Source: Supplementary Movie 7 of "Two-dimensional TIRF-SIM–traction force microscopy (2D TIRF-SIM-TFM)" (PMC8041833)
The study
The authors combine fast super-resolution TIRF-SIM imaging with traction force microscopy, in which a cell's forces are calculated from the shifts of fluorescent beads on a soft elastic gel. They test the method in simulations and on several living cell types.

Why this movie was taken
It is the raw-image example for primary Atlantic salmon keratocytes (skin epithelial cells), chosen as a model of cell migration. A single cell that has separated from the sheet growing off a scale sits on a 10 kPa silicone gel. Cyan: cell membrane (CellMask Green). Magenta: 40 nm red beads fixed to the gel surface, about 15 per µm². Left: TIRF-SIM. Right: the same field in widefield (WF), made by averaging the raw SIM frames. Acquired at 2.5 frames per second (0.4 s per frame); stated duration 24 s. A 5 s pause was made after 30 frames to limit phototoxicity; the printed clock (0.0 to 23.6 s) appears not to count it. Scale bar 10 µm.

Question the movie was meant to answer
How do the cell outline and the beads beneath and around it change over time, if at all, and how do the two imaging modes compare?

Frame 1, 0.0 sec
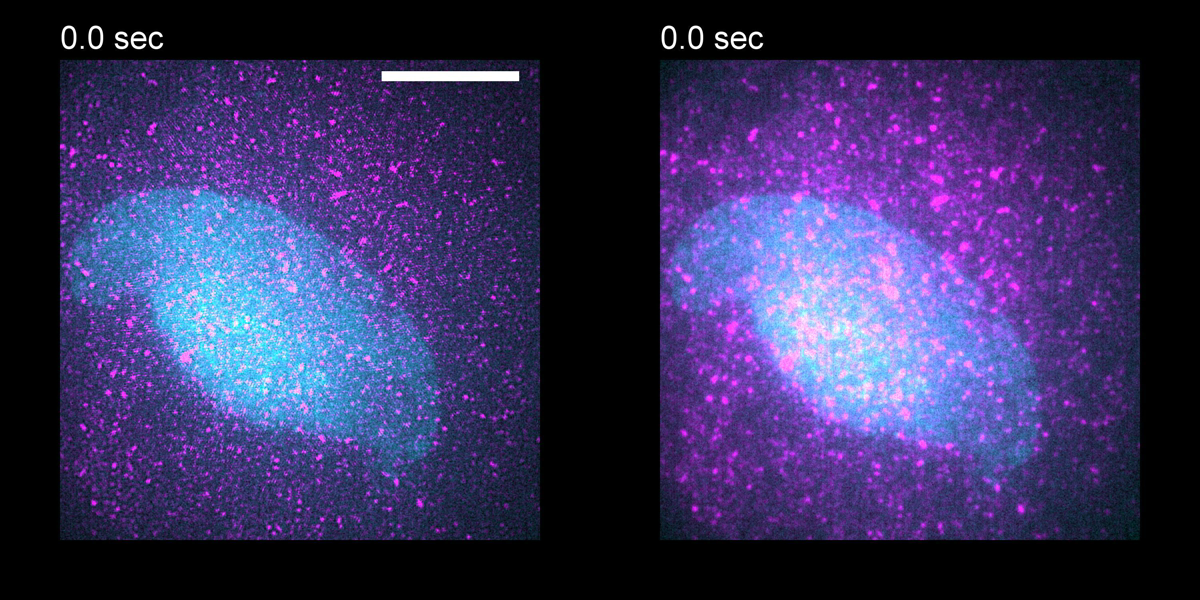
This is a single salmon keratocyte, a skin epithelial cell specialised for fast, smooth crawling, as when fish skin closes a wound. In keratocytes generally, actin polymerises along a broad front and pushes out a thin lamellipodium, adhesions couple that network to the substrate, and myosin II contracts at the rear and sides, pulling the cell body along and releasing the trailing edge. Other work finds the strongest traction under the lateral wings, directed inward. Here the 10 kPa gel acts as the force sensor: where the cell pulls, surface beads should shift, and they should relax once it lets go.

The cell already looks polarised. It is about 30 µm from wing to wing, with one long, smooth convex edge, and on the opposite side a bulging body flanked by two tapering wings. The convex edge is therefore probably the front, though one frame cannot show movement. CellMask is dim and even across the presumed lamellipodium and wings and strongest toward the rear, probably because the thicker body carries more membrane, with closer contact to the gel another possibility. Beads lie under and around the cell, but without a reference position they do not yet report force. TIRF-SIM separates many beads that merge in widefield, which should allow finer displacement tracking.

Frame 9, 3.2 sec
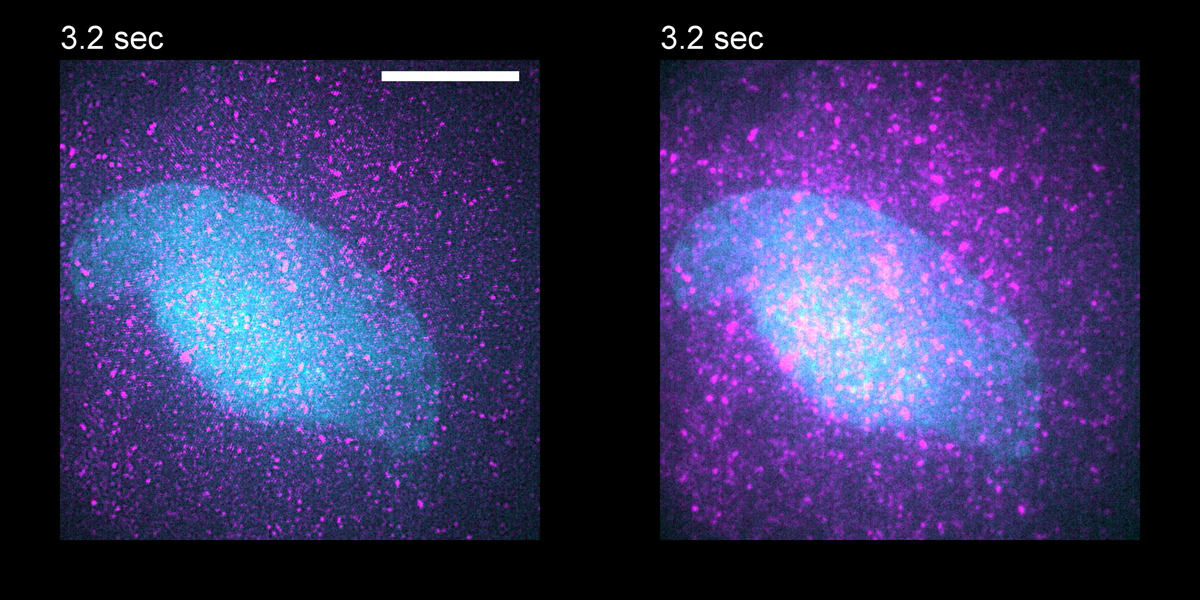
The keratocyte is crawling with its convex edge in front, which confirms the polarity suspected earlier. The broad front has advanced smoothly by roughly 0.4 µm in 3.2 s, or about 8 µm/min, a plausible pace for a keratocyte. It keeps its arc with no ruffles or separate protrusions, as expected if actin assembly pushes evenly along the lamellipodium.

The rear is less even. At the far flank, the pointed end of the trailing wing thins and fades over about 2 s, shortening the wing by roughly 1.5 µm, and the margin between it and the body draws into a shallow notch. The other wing shortens much less. Adhesion release under myosin-driven contraction is the probable cause; neither is labelled.

The gel responds. Beads behind the fading tip move about 100 nm outward, away from the cell, most of it after 1.6 s, as expected when a stretched gel relaxes where a tip lets go. Beads under the front part of the same wing move about 80 nm inward, and those under the opposite wing about 40 nm inward, so the cell is tightening its grip on both sides as it advances. These shifts are small enough to miss by eye.

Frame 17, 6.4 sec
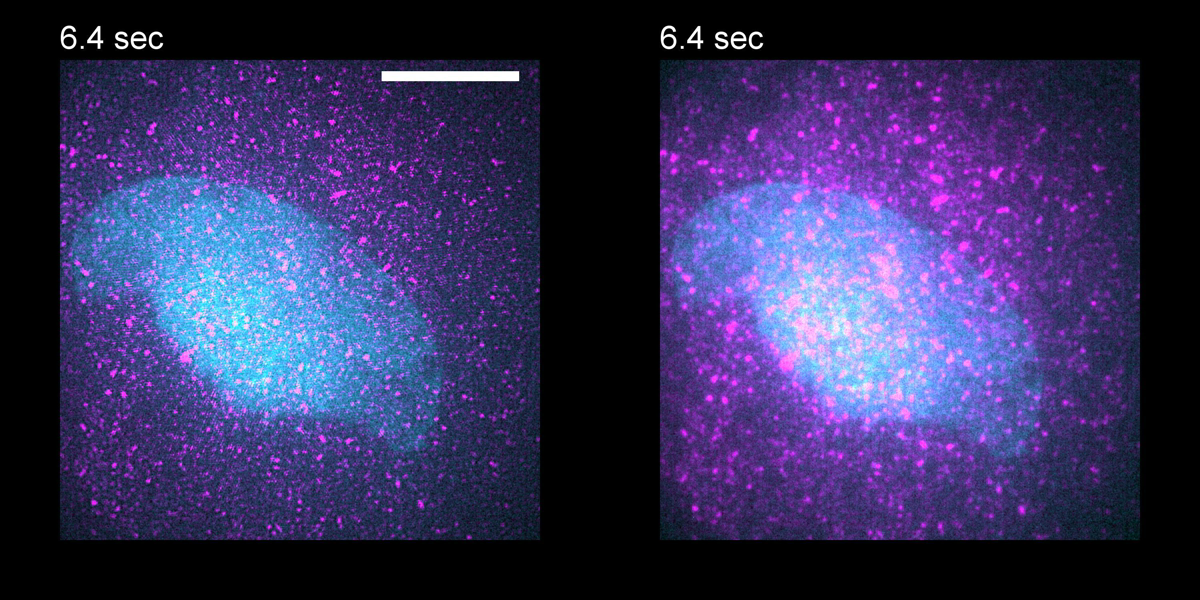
The keratocyte keeps gliding at a nearly steady pace, with its rear roughly matching its front. The convex edge has moved forward by about another 0.4 µm, close to the earlier rate, and still shows no ruffle or pause. This fits continuous actin assembly, with the arc probably held by membrane tension and a graded actin network.

The body's rear margin has advanced by a similar small amount, so the cell is translating rather than spreading. The wing that shortened most before now holds its tip nearly in place while the margin beside it moves forward, deepening the notch. Adhesions there may still be resisting the pull. The opposite wing tip has drawn in slightly, so the two sides seem to release independently.

Traction keeps building under both wings. Beads beneath the front part of the narrowing wing move another 70 nm or so inward, those under the opposite wing about 50 nm inward, and beads behind the narrowing tip continue to relax outward by about 60 nm. The bright cluster beside the body's rear edge barely moves, so the cell pulls mainly through its wings and little through its body.

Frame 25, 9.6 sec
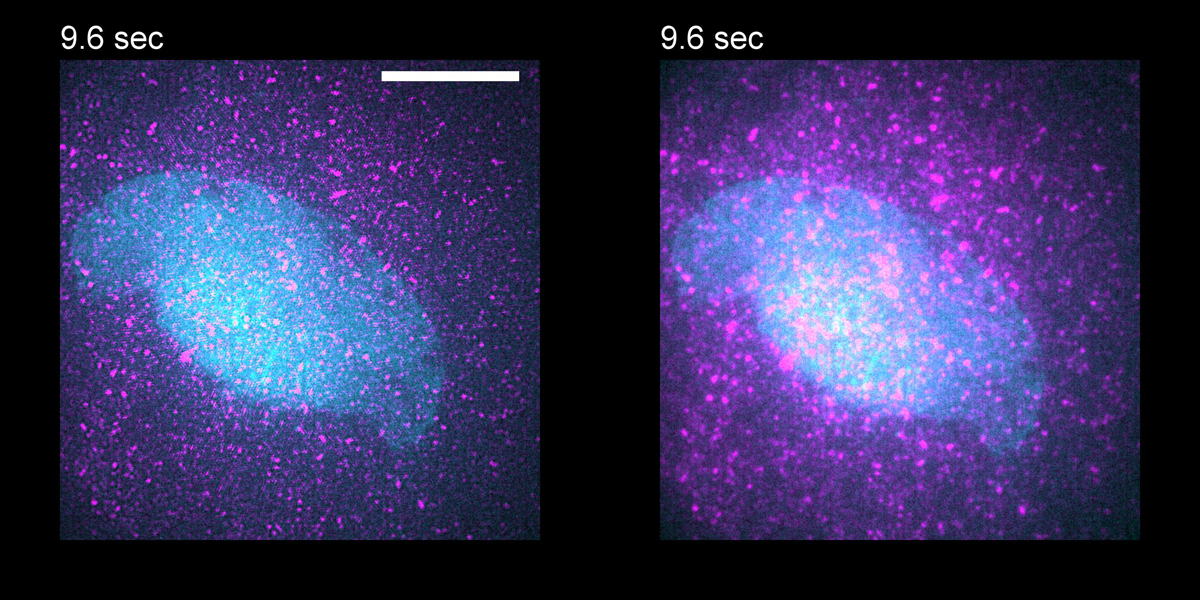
The keratocyte keeps its steady glide, with front and rear still moving at similar rates. The convex edge gains roughly another 0.4 µm, close to 8 µm/min as before, and the body's rear margin follows by about as much.

The main change is in the wing beside the deepening notch. The rear margin between this wing and the body moves gradually forward while its tip advances only slightly, leaving a narrower tail. The tip is probably held by remaining adhesions as contraction and forward motion pull in the less anchored margin, although no adhesion or myosin marker tests this.

Small patches of ventral membrane just behind the front look dimmer. In TIRF this could mean that the membrane there sits slightly farther from the gel, but uneven dye or illumination is possible.

The gel agrees that the tip has stopped slipping: beads behind it relax outward by only about 20 nm now, against about 100 nm in the first 3 s. Meanwhile beads under the broader wing move about 60 to 80 nm inward and those under the narrow wing up to about 60 nm inward, so the pull goes on growing on both sides.

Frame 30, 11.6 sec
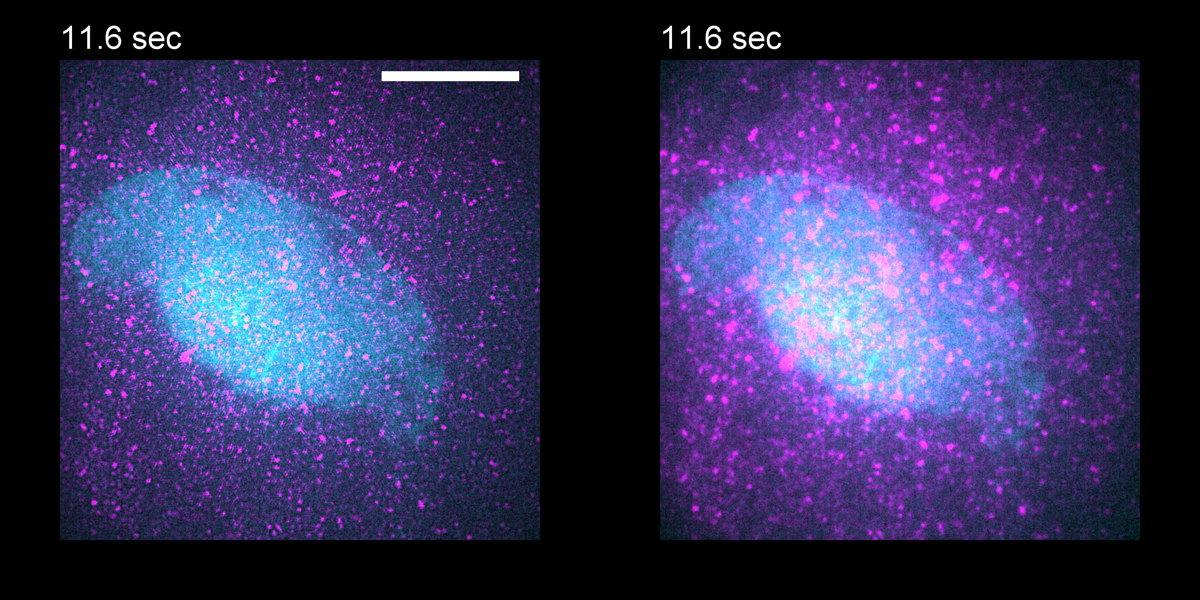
The keratocyte glides on while the narrowed wing slowly loosens. The wing's tail loses about a tenth of its CellMask signal over these 2 s, its tip draws in slightly, and a small step forms where its outer margin meets the advancing front. The ventral membrane there is probably thinning or peeling off the gel as the last adhesions weaken under contraction. Widefield shows the same dimming, but it averages the same raw frames, so it cannot separate lifting from membrane loss. Uneven bleaching is less likely, because the body stays bright.

The convex front gains about 0.3 µm, near its earlier pace, so this local loosening neither stalls nor visibly speeds protrusion. Dim patches just behind the front persist across neighbouring frames, which argues against flicker but does not prove lifted membrane.

Beads beneath the two wings move about 40 nm farther inward, continuing the build-up. Beads near the fading tail relax outward by only about 15 nm, so that end is being unloaded gently. Behind the broader wing, beads move about 40 nm outward, a sign that the gel there is being let go too.

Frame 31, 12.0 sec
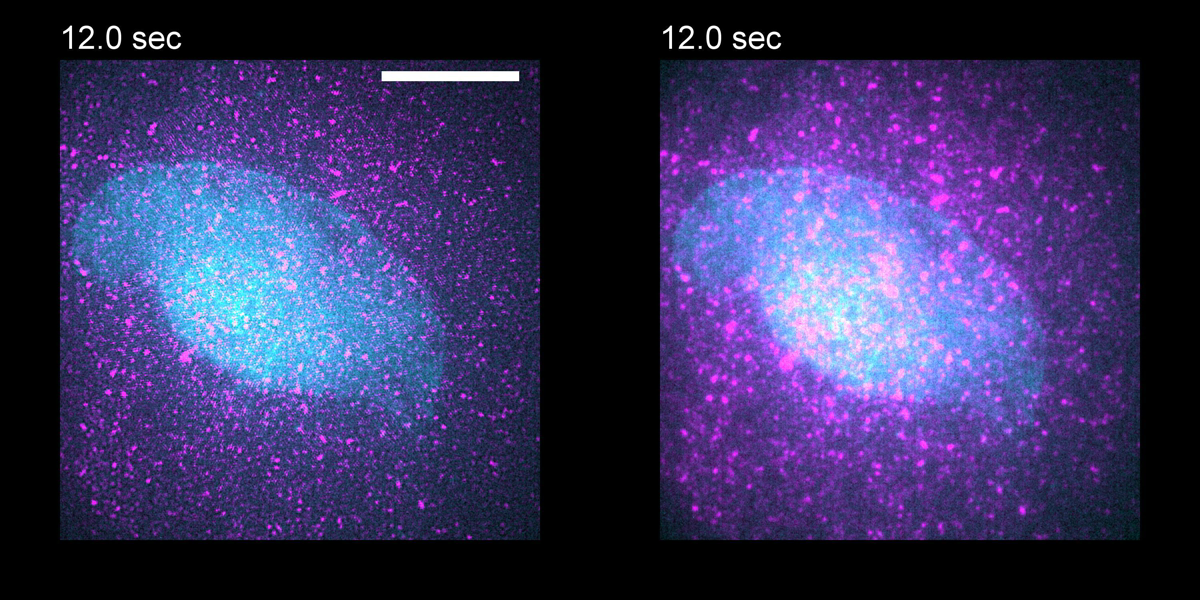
The keratocyte kept gliding and pulling through the imaging pause, which falls here: 30 frames were already recorded at 11.6 s, so about 5 s really passed although the clock advances only 0.4 s. The convex front has gained roughly 0.5 to 0.8 µm and the body's rear margin has followed. Spread over the real interval, that is close to the earlier 8 µm/min, so this is not a sudden lunge, and actin assembly and rear release probably continued at their usual pace in the dark.

At the narrowed wing, the tail has shortened by about another 1 µm and the small step on its outer margin has smoothed into the front's arc. Thin membrane strands now trail behind it, probably retraction fibres left where small contacts still hold the gel. Whether the tail slid or snapped free is hidden by the gap.

Beads under both wings have jumped about 90 to 110 nm inward, toward the body. At the rate seen before the pause, nearly 20 nm/s under either wing, that is what 5 s of steady pulling would give, so it need not be a burst. Behind the broader wing, beads have moved nearly 90 nm outward, where the gel relaxes after the cell has passed.

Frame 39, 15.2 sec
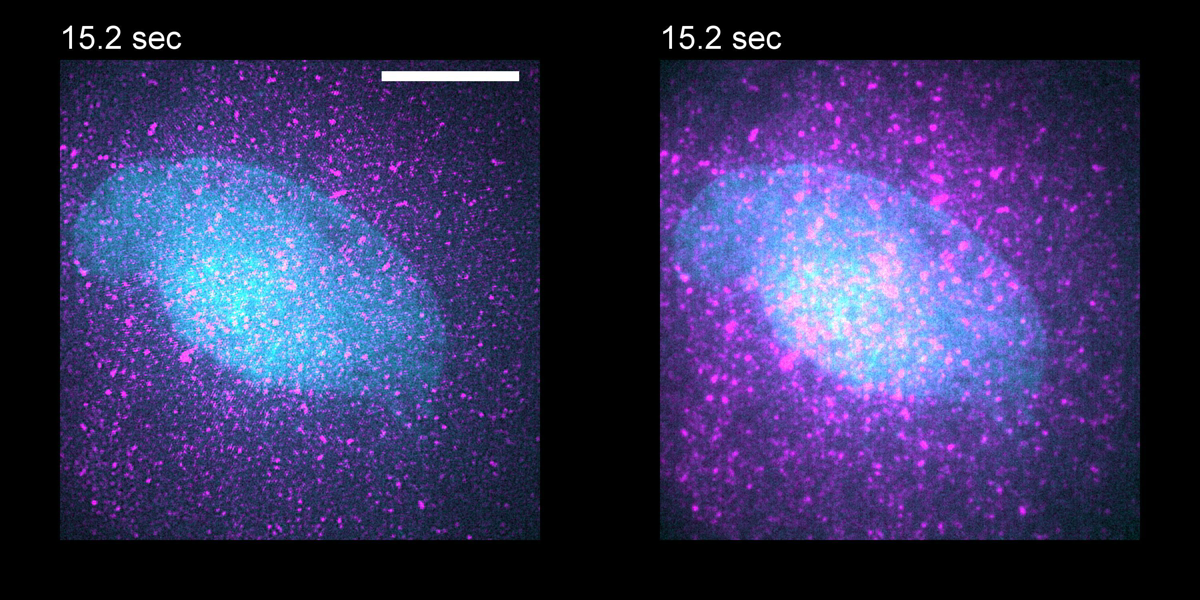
The keratocyte resumes the same smooth glide after the pause. Its convex front gains roughly another 0.4 µm in 3.2 s, near the earlier 8 µm/min, and the body's rear margin creeps forward too. The unchanged pace supports the view that protrusion and rear release ran on through the unrecorded seconds, with no visible sign of light damage.

The narrowed wing continues its slow release. Its faint tail shortens slightly and loses more CellMask contrast, with no abrupt jump, and the thin strands behind it persist, as if a few small contacts are giving way last. The opposite wing changes little.

Behind the front, the dim ventral patches persist and one looks somewhat better defined. This membrane may sit a little farther from the gel, but the front ahead of it advances without faltering, so any lifting has not disrupted protrusion.

The grip is moving forward with the cell. At the narrow wing, beads nearest the advancing flank move up to about 95 nm inward, while those that moved most before have stopped. Under the broader wing the inward shift slows to about 40 nm. New adhesions near the front of the wing are probably taking load as older ones behind them pass it on, but neither is labelled.

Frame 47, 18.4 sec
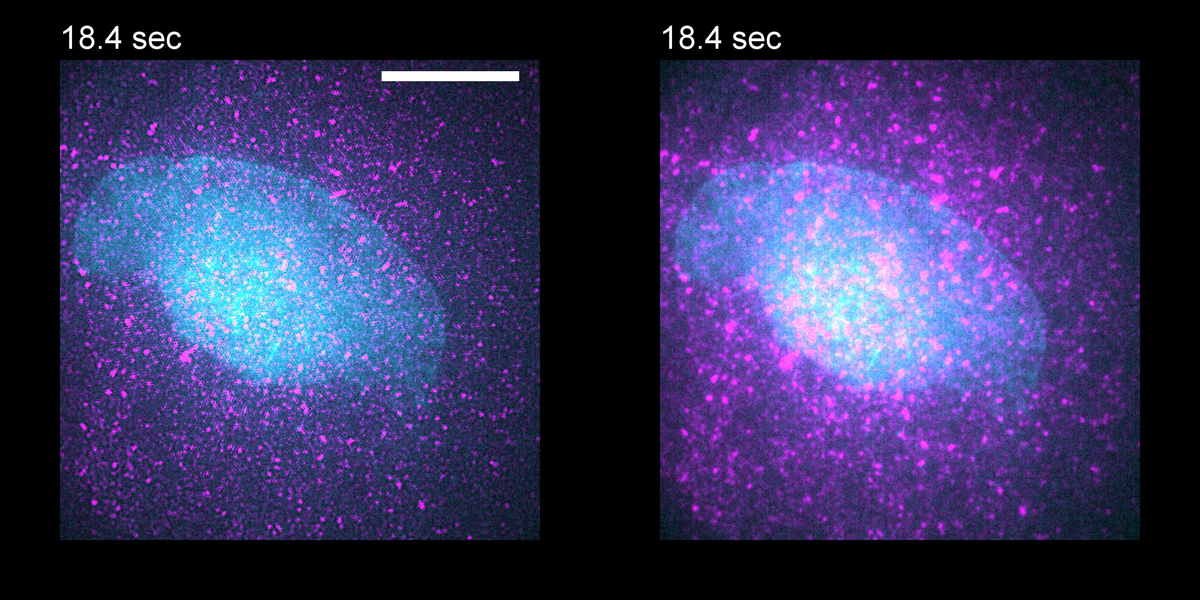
The keratocyte continues its even glide, with assembly at the front and release at the rear still closely matched. The convex edge gains roughly another 0.35 µm in 3.2 s, a little under its earlier pace, and the body's rear margin follows, so the cell moves forward with its shape largely kept.

The narrowed wing is now the fastest-moving part of the rear: its membrane edge withdraws by about 1 µm. It leaves behind thin membrane strands, probably retraction fibres held to the gel at a few points. The opposite wing's outer flank draws in by perhaps 0.2 µm, consistent with gradual release on that side too.

The dim patches behind the front look less distinct now. If they were lifted membrane, it may have settled closer to the gel, but dye or illumination could also explain this.

The gel shows this wing unloading at the back. Beads beneath its rear part move about 75 nm outward, and those midway, which had been pulled in earlier, begin to return. Nearer the front of the same wing, beads still move almost 90 nm inward. The broader wing's beads hardly move, so the pull there is roughly constant.

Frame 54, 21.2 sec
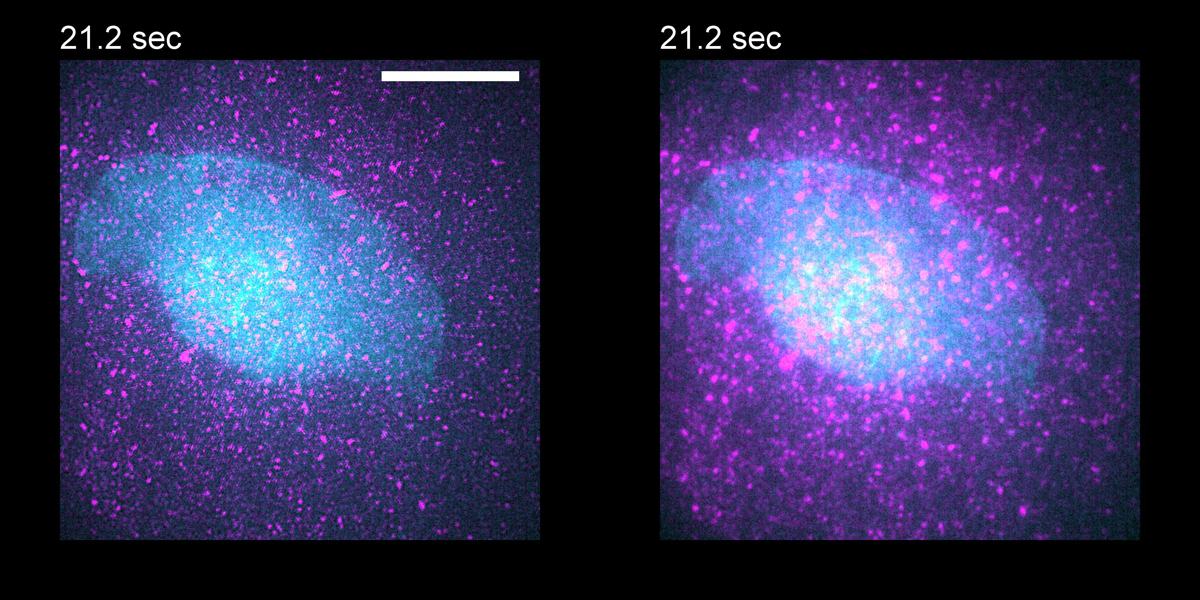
The keratocyte is still gliding, and its narrowed wing is now close to being fully drawn in. The wing's faint tail loses more CellMask signal and its visible end moves toward the cell by about 1 µm, without a single abrupt jump. Thin strands remain behind it. The last adhesions there are probably yielding one after another under rear contraction, although a tail this dim could also be thinning or lifting from the gel. The opposite wing barely changes.

The convex front gains only about 0.2 µm in 2.8 s, roughly 4 to 5 µm/min, so protrusion seems to be easing. The dim ventral patches behind the front are somewhat clearer again, so the membrane there probably did not settle lastingly onto the gel.

The narrow wing is losing its hold on the gel. Beads beneath its middle, pulled inward earlier, slide back outward by nearly 100 nm. The return is progressive over these seconds rather than a single recoil, while beads nearer the front of the wing still move about 65 nm inward. The wing is therefore shifting its load forward as its rear lets go.

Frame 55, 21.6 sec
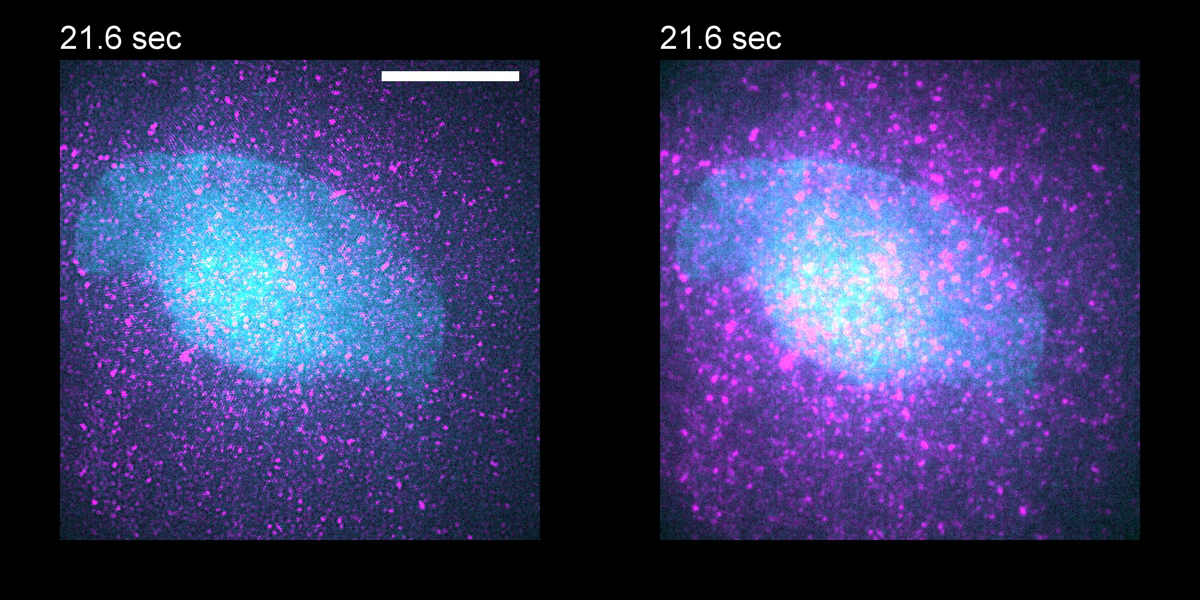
The keratocyte shows no resolvable movement over this single 0.4 s step, as expected at its own pace: the front should gain at most some 0.05 µm, too little to see. The convex edge, the body's rear margin and both wings keep their outlines, so actin assembly and rear release are probably continuing, but too slowly to see between neighbouring frames. The stillness does exclude a fast event: the narrowed wing's faint tail neither snaps forward nor disappears. CellMask brightens by several per cent at once, but so does the empty gel around the cell, so this is an illumination or display step and not membrane gain.

The dim ventral patch near the front of the broader wing keeps its place and contrast in widefield, so it is not frame-to-frame noise, though whether the membrane is lifted there remains open.

Beads under both wings and along the body's rear margin stay within about 15 nm of where they were, close to the measuring noise. The gel therefore shows no abrupt recoil. The slow bead drift of the preceding seconds would cover only about 15 nm in this time, so it could be continuing unseen.

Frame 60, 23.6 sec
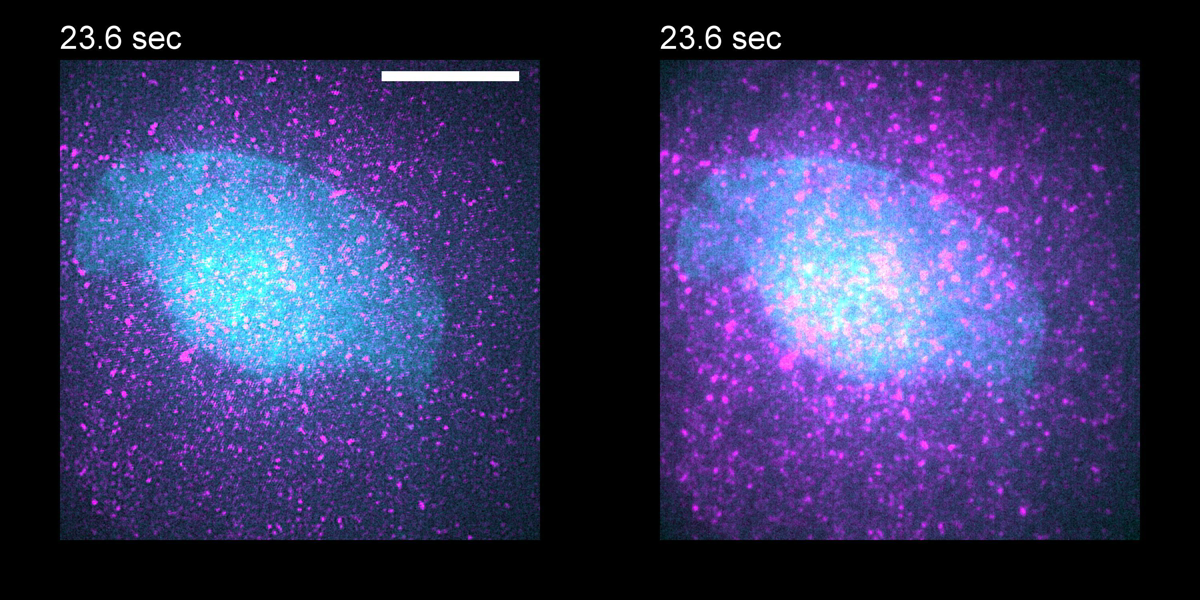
The keratocyte is still gliding as the recording ends, and its narrowed wing has not fully let go. The convex front creeps forward by at most 0.2 to 0.3 µm in 2 s, near the limit of what the frames resolve, and the body's rear margin follows slightly. With the pause counted, the front has averaged about 7 µm/min.

The narrow wing's tail changes little, and thin membrane strands still trail behind it on the gel, probably retraction fibres whose far ends remain stuck. The dim ventral patch in the broader wing also stays put. Fine diagonal striping near the front in TIRF-SIM is probably a reconstruction pattern, not actin bundles.

The broader wing now starts to ease as well: beads beneath it move nearly 60 nm outward, the first clear reversal on that side. At the narrow wing, beads under the leading part still move about 60 nm inward while those farther back keep returning. Over the whole recording the cell moved about 3 µm, and the zones it pulls on moved forward with it, gaining load ahead and losing it behind. Absolute traction still needs a relaxed reference.

